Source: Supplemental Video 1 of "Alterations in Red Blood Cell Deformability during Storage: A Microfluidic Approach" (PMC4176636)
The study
The authors built a microfluidic device with narrow parallel channels of capillary-like size and used high-speed imaging to measure the shape of human red blood cells in flow, including cells stored in a blood bank and cells treated chemically.

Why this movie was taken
It is part of the basic description of the device, with untreated (control) human red blood cells; whether they are fresh or stored is not stated. Unstained cells are seen in transmitted light (grey scale, no marker), with a 100X oil objective and a high-speed camera. The view is the exit of the deformation channels: parallel narrow channels on the left open into a wider region on the right, and flow runs from the channels into it. Channels are 10 µm deep and 1000 µm long; the standard conditions, probably used here, are 7 µm width and 25 µL/h (0.63 cm/s in the channels). Recording was at up to 1250 frames per second; this movie's exact frame interval is not given. No scale bar or clock is printed.

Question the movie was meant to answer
What shape do red blood cells have inside the narrow channels, and does it change, and how, after they exit into the wider region?

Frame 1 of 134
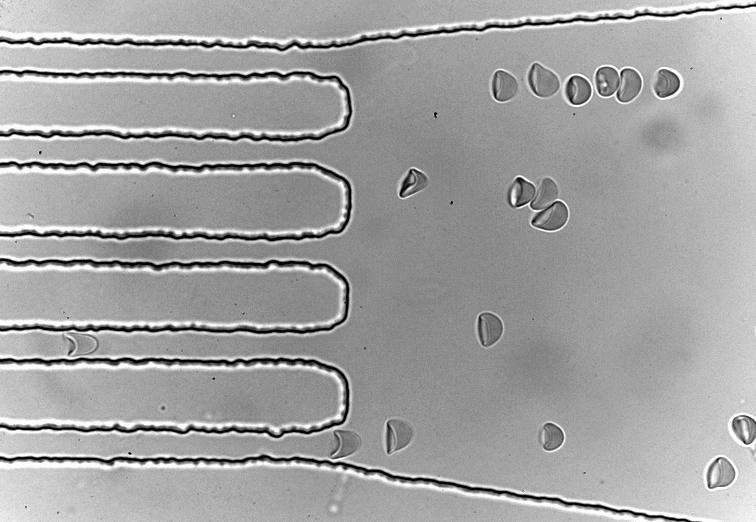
These are human red blood cells, each a flexible membrane backed by a spectrin network around a fluid haemoglobin solution, with no nucleus. At rest, a healthy cell is a biconcave disc about 8 µm across. Its surface area exceeds what its volume requires, so it can fold through capillaries narrower than itself with almost no membrane stretching, and spectrin elasticity then restores the disc. The channels mimic capillaries. The experiment asks what shape the flow imposes there, and how the cell changes once confinement and wall shear drop at the exit.

Cells are already at every stage of the passage. The one still well inside a channel is a parachute: its rounded nose leads downstream and its rear is hollowed, as expected when fluid moves faster along the channel axis than near the walls. The cell at the lowest channel mouth keeps that concave rear, while the one just beyond is broader across the flow and shorter along it, probably because decelerating, spreading fluid squeezes it lengthwise. Farther out, most cells are cup- or D-shaped with a flatter rear, and several tilt or crowd together in files behind their channels. None clearly shows a face-on resting disc, so recovery appears incomplete here, although a single frame cannot give its time course.

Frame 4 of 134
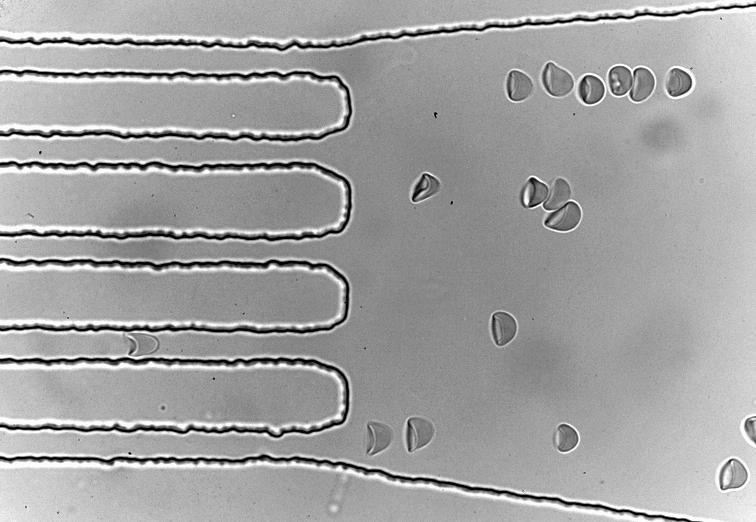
The cell leaving the lowest channel is now opening out. Its parachute skirt widens across the flow by roughly a quarter while its length shrinks slightly, yet its rear stays hollow. This supports the earlier suggestion that decelerating, spreading fluid squeezes cells lengthwise. Over the same interval the confined parachute travels almost twice as far as this exiting cell and over four times as far as cells well beyond the mouths, and it keeps its shape, as expected for a cell in steady balance with channel flow.

If recording was near 1250 frames per second, this took only 2–3 ms. Red cells elsewhere typically need about 100 ms to recover elastically, so the widening is probably driven largely by the flow, with spectrin recoil and loss of confinement contributing. The exiting cell also gains on the slower one ahead, which helps explain the crowded files. Farther out, cups and clustered cells drift with little shape change, so recovery there is slow or still opposed by flow.

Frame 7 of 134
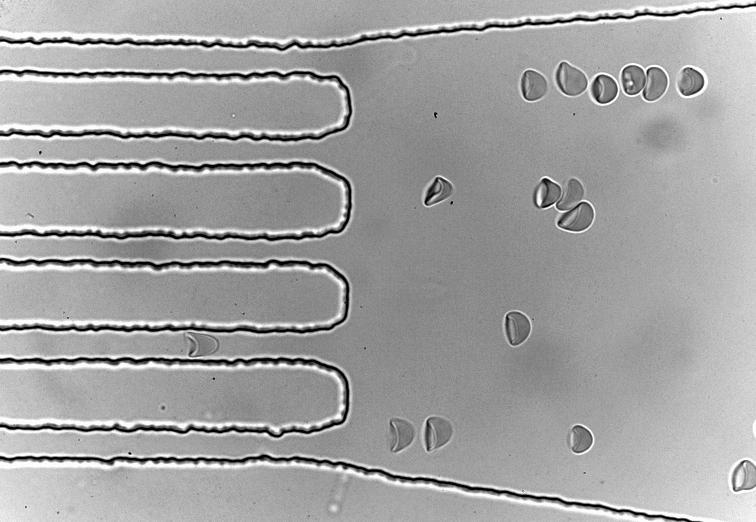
The newly exited cell has slowed without opening further. Its advance falls from about half that of the confined parachute to just under 40%, yet its width and length barely change and its rear stays hollow. The quick widening at the mouth therefore seems to have been a brief response to the steepest deceleration. With that squeeze fading, the remaining cup has to relax by slower spectrin recoil, resisted by membrane viscosity. It is still closing on the flatter-rear cell ahead.

The parachute holds its shape inside the channel. Scaling by the 7 µm channel, it advances about 5 µm per frame, which fits 0.63 cm/s at roughly 1250 frames per second and supports the millisecond timing.

Farther out, cups drift at similar speeds and the touching trio moves as a unit, though contact need not mean adhesion. The tilted, folded cell beyond an upper mouth is slower than cells equally far from the lowest one, perhaps because it lies nearer the floor or roof or its local flow is weaker.

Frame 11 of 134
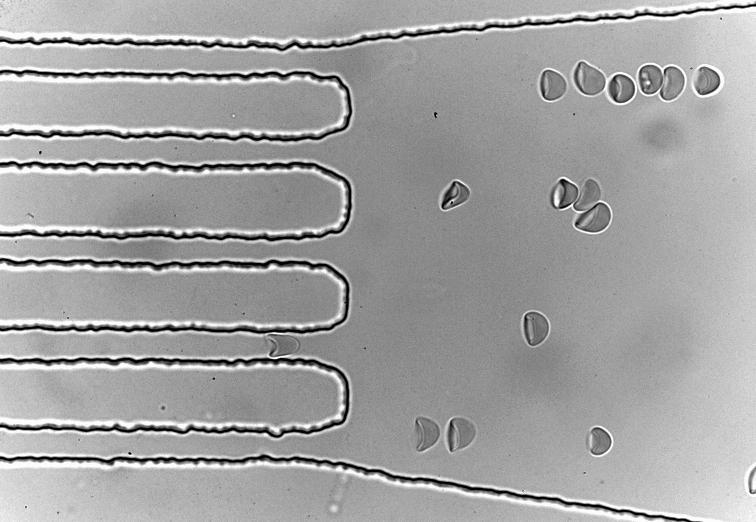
The newly exited cell has nearly settled into the slower flow. It now advances at about 30% of the confined parachute's speed, almost matching the cell ahead, so the gap between them is closing only slightly. Its cup shape hardly changes, which suggests that most of the lengthwise squeeze is over and that the hollow rear is now held by slow membrane relaxation, perhaps with some remaining flow stress.

Farther out, cells drift at a little over a fifth of channel speed. The trio and the upper file keep their arrangement and tilts, so local velocity gradients are probably too weak to tumble or separate them over these roughly 3 ms. At this pace a cell would cross the exit region in about 75 ms at 1250 frames per second. Fast elastic recovery elsewhere takes about 100 ms, with slower stages lasting seconds (PMC13303521), so many cells may leave view still cupped.

The parachute is nearing its mouth, nose forward and rear hollow, with no visible widening before the walls end.

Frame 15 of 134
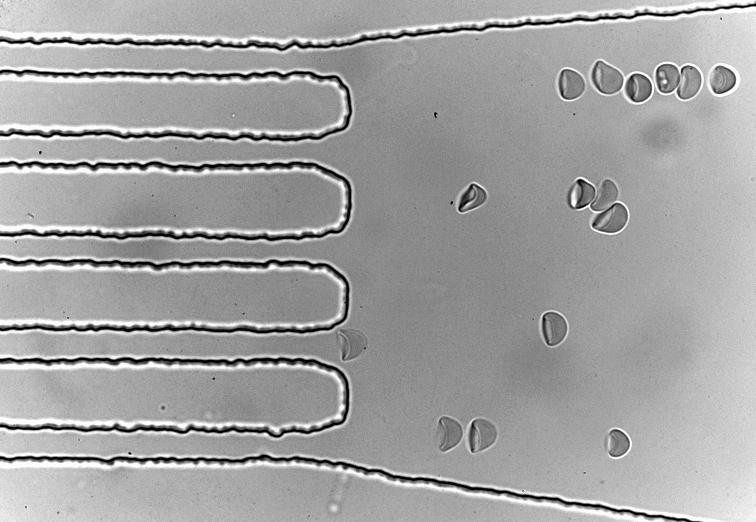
The last confined cell now crosses its mouth and turns from a parachute into a broad cup, repeating in one continuously followed cell what the lowest cell did earlier. Its speed falls by about a third over these four frames, step by step as the walls round away. Over the same stretch its skirt opens by roughly a third, from about 5.5 to 7 µm, becoming about as wide as the channel itself, while its length drops about 15%. Most of the opening comes after the nose enters the flare, so loss of side confinement and flow-driven lengthwise squeezing act together. At about 3 ms, this is probably too fast for spectrin recoil alone.

The rear stays hollow, so the cell has changed its deformation rather than recovered its disc. Because width grows more than length shrinks, its depth-wise shape has probably changed too, which this view cannot show.

The lowest pair, exposed to slow flow for longer, remains cupped at nearly constant spacing, supporting slow relaxation after fast opening. The trio and upper file drift essentially unchanged.

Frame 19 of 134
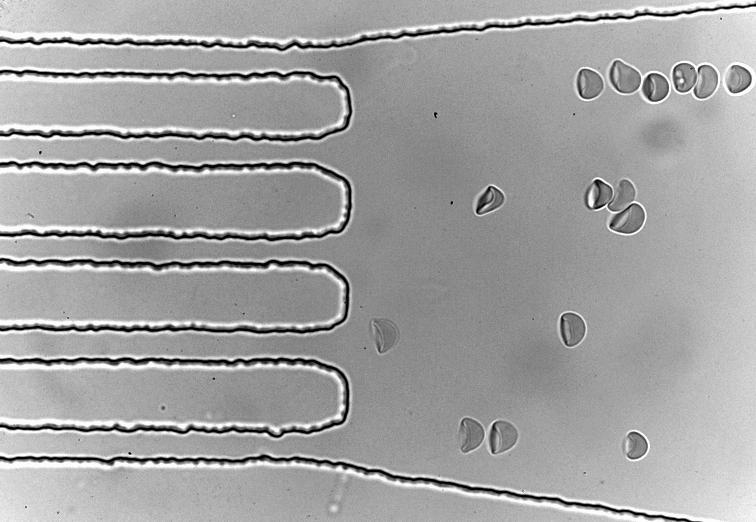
The last cell to exit is now braking in the open region, and its skirt finishes opening. Its step per frame falls smoothly by about half, from roughly 65% to 30% of channel speed. It widens only about another 10%, nearly all within the first two frames, and shortens about as little. Most of the reshaping therefore happened at the mouth, as with the lowest cell earlier. Its rear outline looks flatter, though a slight tilt could contribute, so this is at most an early sign of the hollow filling.

The cell also veers toward the device midline with its nose turned along that path. It is probably following a streamline bent by unequal outflow from neighbouring channels, since red cells cannot steer themselves.

The lowest pair keeps its spacing, with the trailing cell still hollow. The tilted cell, trio and upper file drift at slightly under a quarter of channel speed without clear reshaping, again consistent with slow relaxation. No cell remains confined in view.

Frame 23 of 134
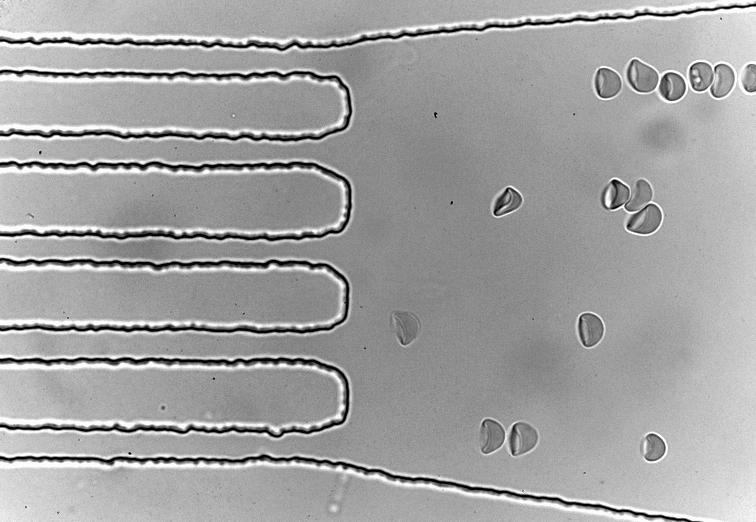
The last cell to exit has now almost merged with the general drift, so all the cells in view are in the slow phase. Its advance falls to just over a quarter of the earlier channel speed, against slightly over a fifth for the cells farthest out. This is what continuity predicts, because the same fluid volume is spread over a much wider cross-section. With little deceleration left to squeeze it, the cell keeps its width and length within measurement error. It still slants toward the midline, perhaps tilting a little more, which makes any filling of its rear hard to judge.

The lowest pair, tilted cell, trio and upper file travel only about half a cell diameter, with shapes and contacts unchanged. Stable outlines over about 3 ms fit membrane viscosity slowing spectrin recoil, though too little time has passed to measure that rate. The leading cell of the upper file begins leaving view without having shown a clear return to a disc.

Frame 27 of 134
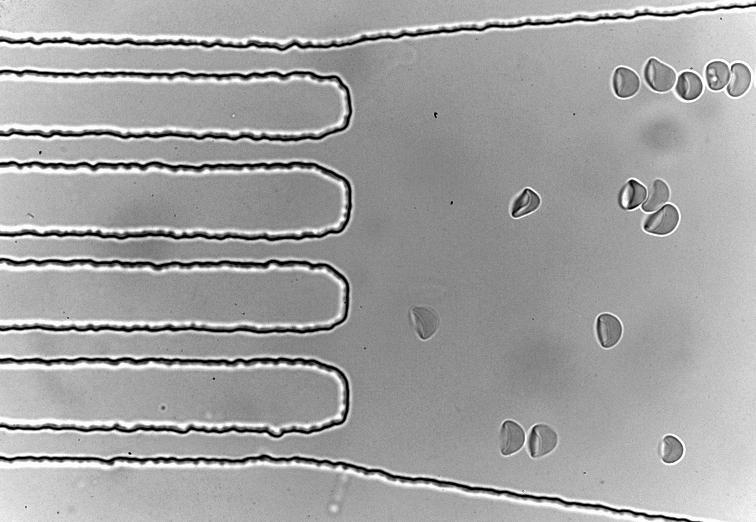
Every red cell is now carried in the same slow stream, so deceleration no longer drives much reshaping. The last cell to exit advances about as far as the cells well downstream, roughly a quarter to a fifth of channel speed. Its width and length hold steady, and it still angles toward the midline while the lowest pair drifts slightly outward with the widening wall.

The first hint of elastic recovery may be in the trailing cell of that pair. Its rear, hollow since the channel, now looks nearly straight, making the cell more D-shaped without clear widening. Its spectrin network and membrane bending stiffness are probably pushing the hollow out as flow stress fades, although a small tilt could look similar.

The cells ahead keep their D shapes. The trio also stays together, with its crescent-shaped member still nested against its neighbours. No cell has regained a clear disc, including the leader of the upper file, which has now essentially left view.

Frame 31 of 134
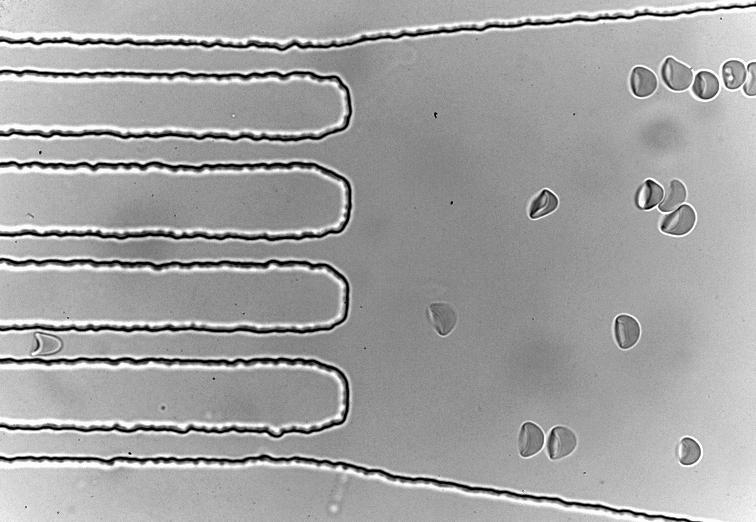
A fresh red cell now comes down the channel beside the lowest one, already folded into a parachute. Its rounded nose leads and two trailing rims enclose a deep hollow. From its first full appearance it keeps this form while advancing almost 5 µm per frame, matching the earlier confined cell. Two cells with the same shape and speed suggest that the channel flow sets this form. The clear gap on either side implies that fluid shear and pressure, carried through a thin plasma or buffer layer, do the bending, with little or no wall contact.

The released cells travel at only about a fifth of that speed and show no new reshaping. The trailing cell of the lowest pair still has a nearly straight rear, which makes a momentary tilt less likely and modestly supports slow elastic filling of its hollow. The crescent-shaped member of the trio remains bent around its neighbour, so contact or hydrodynamic crowding may be holding back its recovery.

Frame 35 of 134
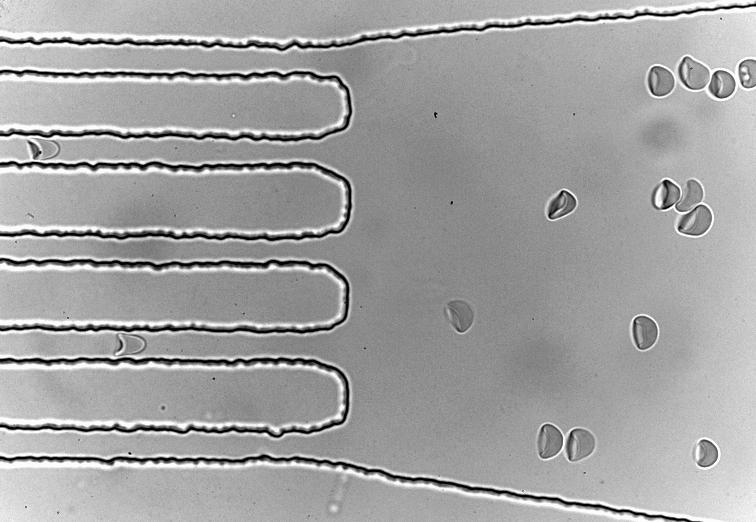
A second red cell now arrives folded, in an upper channel, so the channels keep delivering cells that were bent upstream of this view. Its nose leads and its rear is hollow, but the rear fold is darker and less even than in the parachute below. It is probably slightly tilted or off the channel axis, where an asymmetric, slipper-like fold is known to be possible. It also advances about 10% more slowly, which would fit an off-axis position or slightly weaker flow in that channel, though only a few steps are available.

The lower parachute keeps its deep hollow and steady speed of nearly 5 µm per frame, again showing a maintained balance between flow and membrane elasticity.

The released cells move at roughly a fifth of that speed without clear reshaping. The trailing cell of the lowest pair keeps its nearly straight rear, making a brief wobble less likely but showing no further recovery. The folded cell beyond the upper mouth now keeps pace with its neighbours, mainly because the lowest pair has slowed to match it. Its earlier lag therefore says little about that cell, which had simply finished braking sooner.

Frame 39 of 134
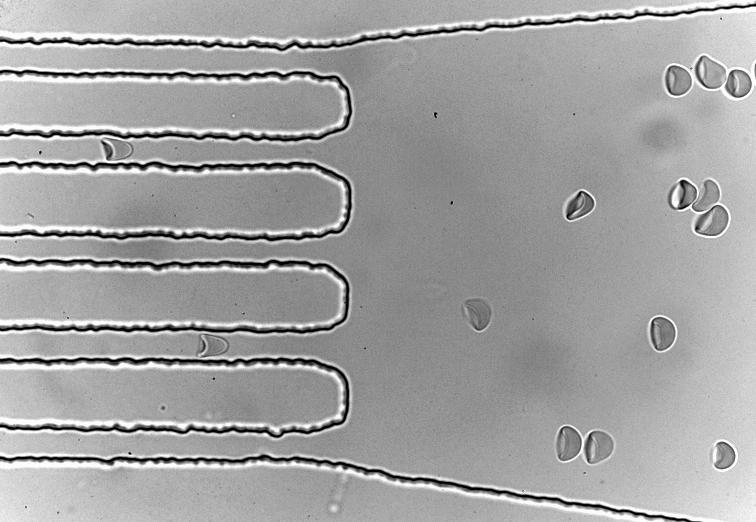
The confined cells keep their folds while the released cells keep relaxing too slowly to measure. The upper parachute still has a dark, lopsided rear after several cell lengths of travel, so its asymmetry is not a passing wobble. A fixed speck in that channel overlapped its rear earlier and exaggerated the unevenness I described, but the fold remains dark now that the cell has moved clear.

This cell still advances about 10% more slowly than the lower parachute, roughly 4.4 against 5 µm per frame. It runs near the channel's midline in this view, so a sideways offset is a weaker explanation. It may instead sit off-centre in the 10 µm depth, or its channel may carry slightly less flow.

Beyond the mouths, cells drift at about a fifth of channel speed. The most recently released cell stays slanted and hollow-backed, while the trailing cell of the lowest pair keeps its straight rear and the trio its contacts. None shows measurable further recovery.

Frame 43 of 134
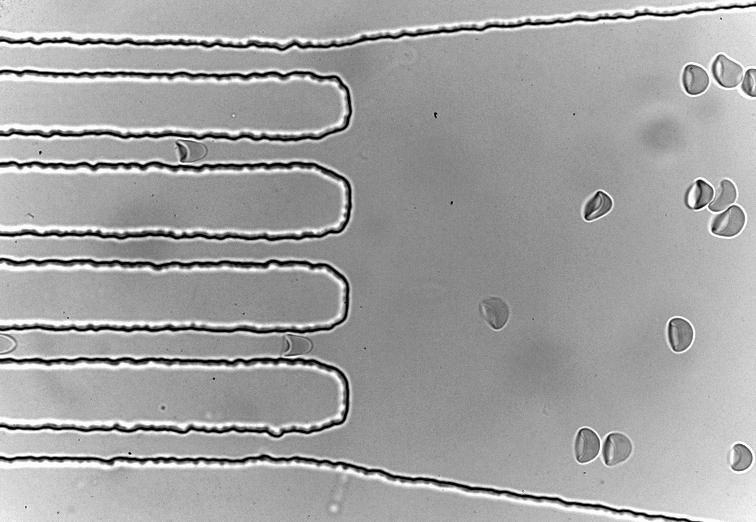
The lower parachute reaches the brink of its mouth still held by channel flow, so this system shows no shape change ahead of the exit. It advances about 5 µm per frame up to the start of the flare, with its length, width and hollow rear unchanged within error. Membrane tension and spectrin elasticity are still balancing the same shear, and opening should begin only once the walls recede.

Another cell now enters the same channel, nose first. It trails by roughly 70 µm, many cell lengths, so these cells are probably bent individually by the flow rather than by pushing neighbours. Its rear is still out of view.

The upper parachute keeps its uneven dark fold and its 10% slower speed, supporting a lasting off-centre or tilted posture.

The released cells drift at about a fifth of channel speed. The last to exit, some 20 ms out if recording was near 1250 frames per second, remains slanted and cupped, which again fits recovery much slower than the opening at the mouth.

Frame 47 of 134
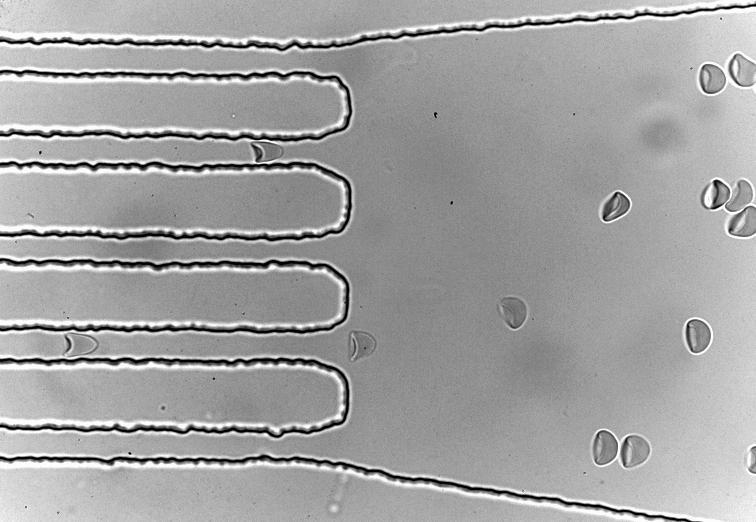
The parachute that was at the brink of its mouth now opens into a broad, still hollow-backed cup, so a second continuously followed cell repeats the exit response. Its step per frame falls by nearly half. Its skirt widens by about 40%, mostly over the last three frames as its rims leave the walls, while its length drops by 15–20%. This close repeat suggests the response comes from the exit geometry and braking flow rather than a peculiarity of one cell. The membrane and spectrin network evidently yield within about 3 ms, if recording was near 1250 frames per second.

The follower, now fully visible, is a slightly longer parachute with a deep, nearly symmetric hollow. Still at full channel speed, it begins gaining on the braking cell, an early step toward the files seen downstream. The upper parachute remains unevenly folded and somewhat slower.

Released cells drift at just under a quarter of channel speed without measurable recovery over these few frames. The trio keeps its contacts as it begins leaving view.

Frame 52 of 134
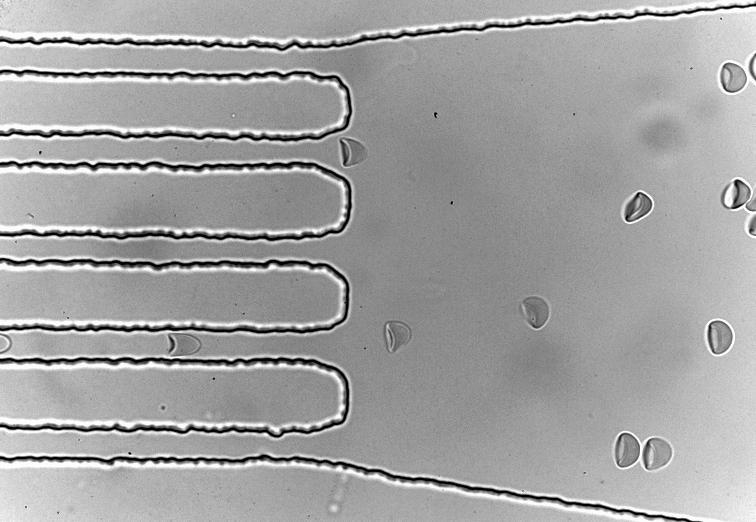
The unevenly folded cell now leaves its upper channel and opens much as the two symmetric parachutes did, so a lopsided fold does not prevent the exit response. It holds its form for the first two frames, then its step falls by roughly a third as the walls recede. Its skirt widens by about a third while its length drops nearly a fifth. The dark, hollow rear persists but looks more even, perhaps because the spreading flow partly squares up a tilted cell.

The previously released cup brakes to about 30% of channel speed with little further widening. It also slants toward the midline, as did the earlier cell apparently released from the same mouth, which supports a bent streamline rather than a property of either cell.

The follower stays a deep parachute at nearly 5 µm per frame, and another nose appears about 45 µm behind. Farther out, cells drift at a little over a fifth of that speed without measurable recovery over these few frames, and the trio is mostly out of view.

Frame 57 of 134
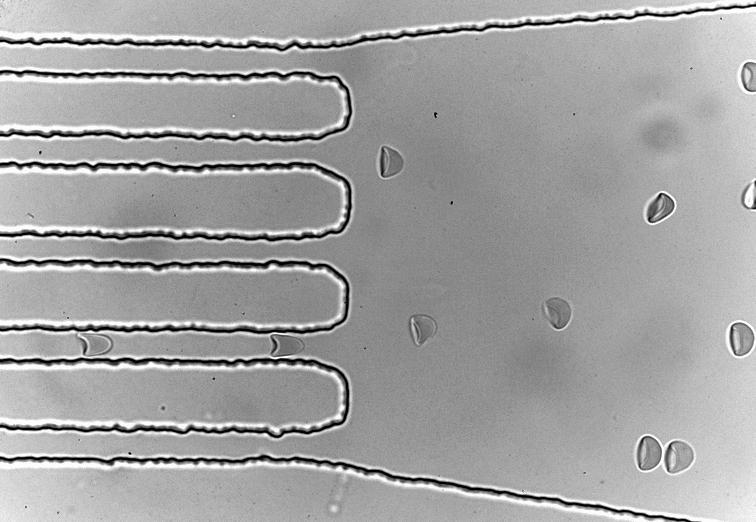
The upper-channel cell completes its exit response, as its rims were still in the flare five frames ago. Its step falls from about two thirds to one third of its channel speed, while the cell widens another 10% and shortens roughly 15%. Its uneven hollow becomes an almost straight, dark rear, making it D-shaped sooner than the symmetric parachutes. Braking flow and a change in tilt are likelier causes than spectrin recoil in about 4 ms.

It veers toward the midline from one side while the cup from the lower channel approaches from the other. This symmetry supports curved streamlines, perhaps drawn toward a region with less outflow between those mouths.

In that lower channel, two deep parachutes travel at matching speed and keep about 46 µm between noses, so neither is pushing the other. The leader has closed nearly 20 µm on the slowed cup, showing how files form by braking. Cells farther out drift at just over a fifth of channel speed without measurable recovery over this short interval.

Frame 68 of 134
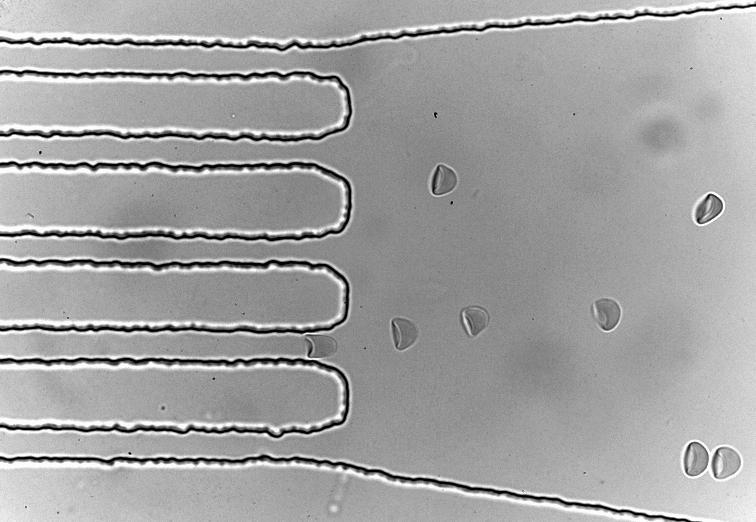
The leading parachute of the lower channel has left and opened, and its follower now reaches the mouth, still folded. The leader keeps channel speed until the flare, then slows progressively to a little over a quarter of it. It ends about 40% wider and a fifth to a quarter shorter. Its rear becomes nearly straight while it slants toward the midline, so tilt may hide some remaining hollow.

The file now tightens as continuity predicts. The leader and the cup ahead entered about 70 µm apart and are now about 17 µm apart, close to the reduction in speed. Red cells therefore gather simply because leading cells brake first; no attraction is needed.

Cells farther out drift at a little over a fifth of channel speed. The first cell followed out of this channel still has a visible fold some 50 frames later, about 40 ms if recording was near 1250 frames per second. Yet its outline has slowly rounded: its short-to-long ratio is about 0.85, against roughly 0.76 soon after its exit. That gradual change fits slow membrane recovery after fast, flow-driven opening, although a slow turn of the cup toward the viewer could add to it.

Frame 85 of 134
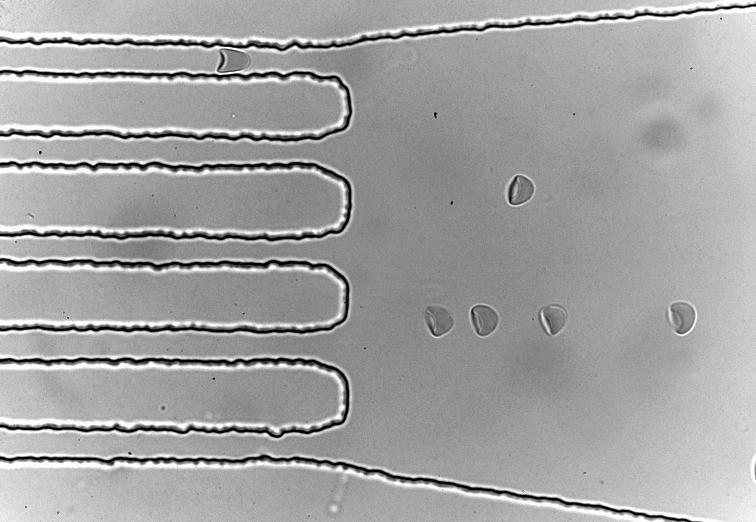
The follower from the lower channel completes the fourth closely followed exit from an inner channel mouth. It slows smoothly to general drift, about a quarter of channel speed, within roughly nine frames, then holds that pace. It opens to about a third wider and ends about a quarter shorter, though it is tilted. Its spacing behind the former leader falls from about 46 to 11 µm, as expected if only the flow slows it.

The four cells from this mouth now drift in file, forming a rough series of times since exit. Between cells, the fold does not disappear in order of age: the oldest, followed since its exit near frame 15, still has a curved fold some 70 frames later, about 56 ms if recording was near 1250 frames per second. Within a single cell, however, slow rounding can be followed. The former leader's short-to-long ratio rises from about 0.75 to 0.81 here and its straight rear begins to bow outward. Membrane recoil probably contributes, but a gradual turn of the cup would look similar. The lowest pair and the folded upper cell leave without forming a clear disc.

A new deep-hollowed parachute travels the outermost upper channel about 5% slower than those of the lower inner channel, so that channel imposes much the same fold.

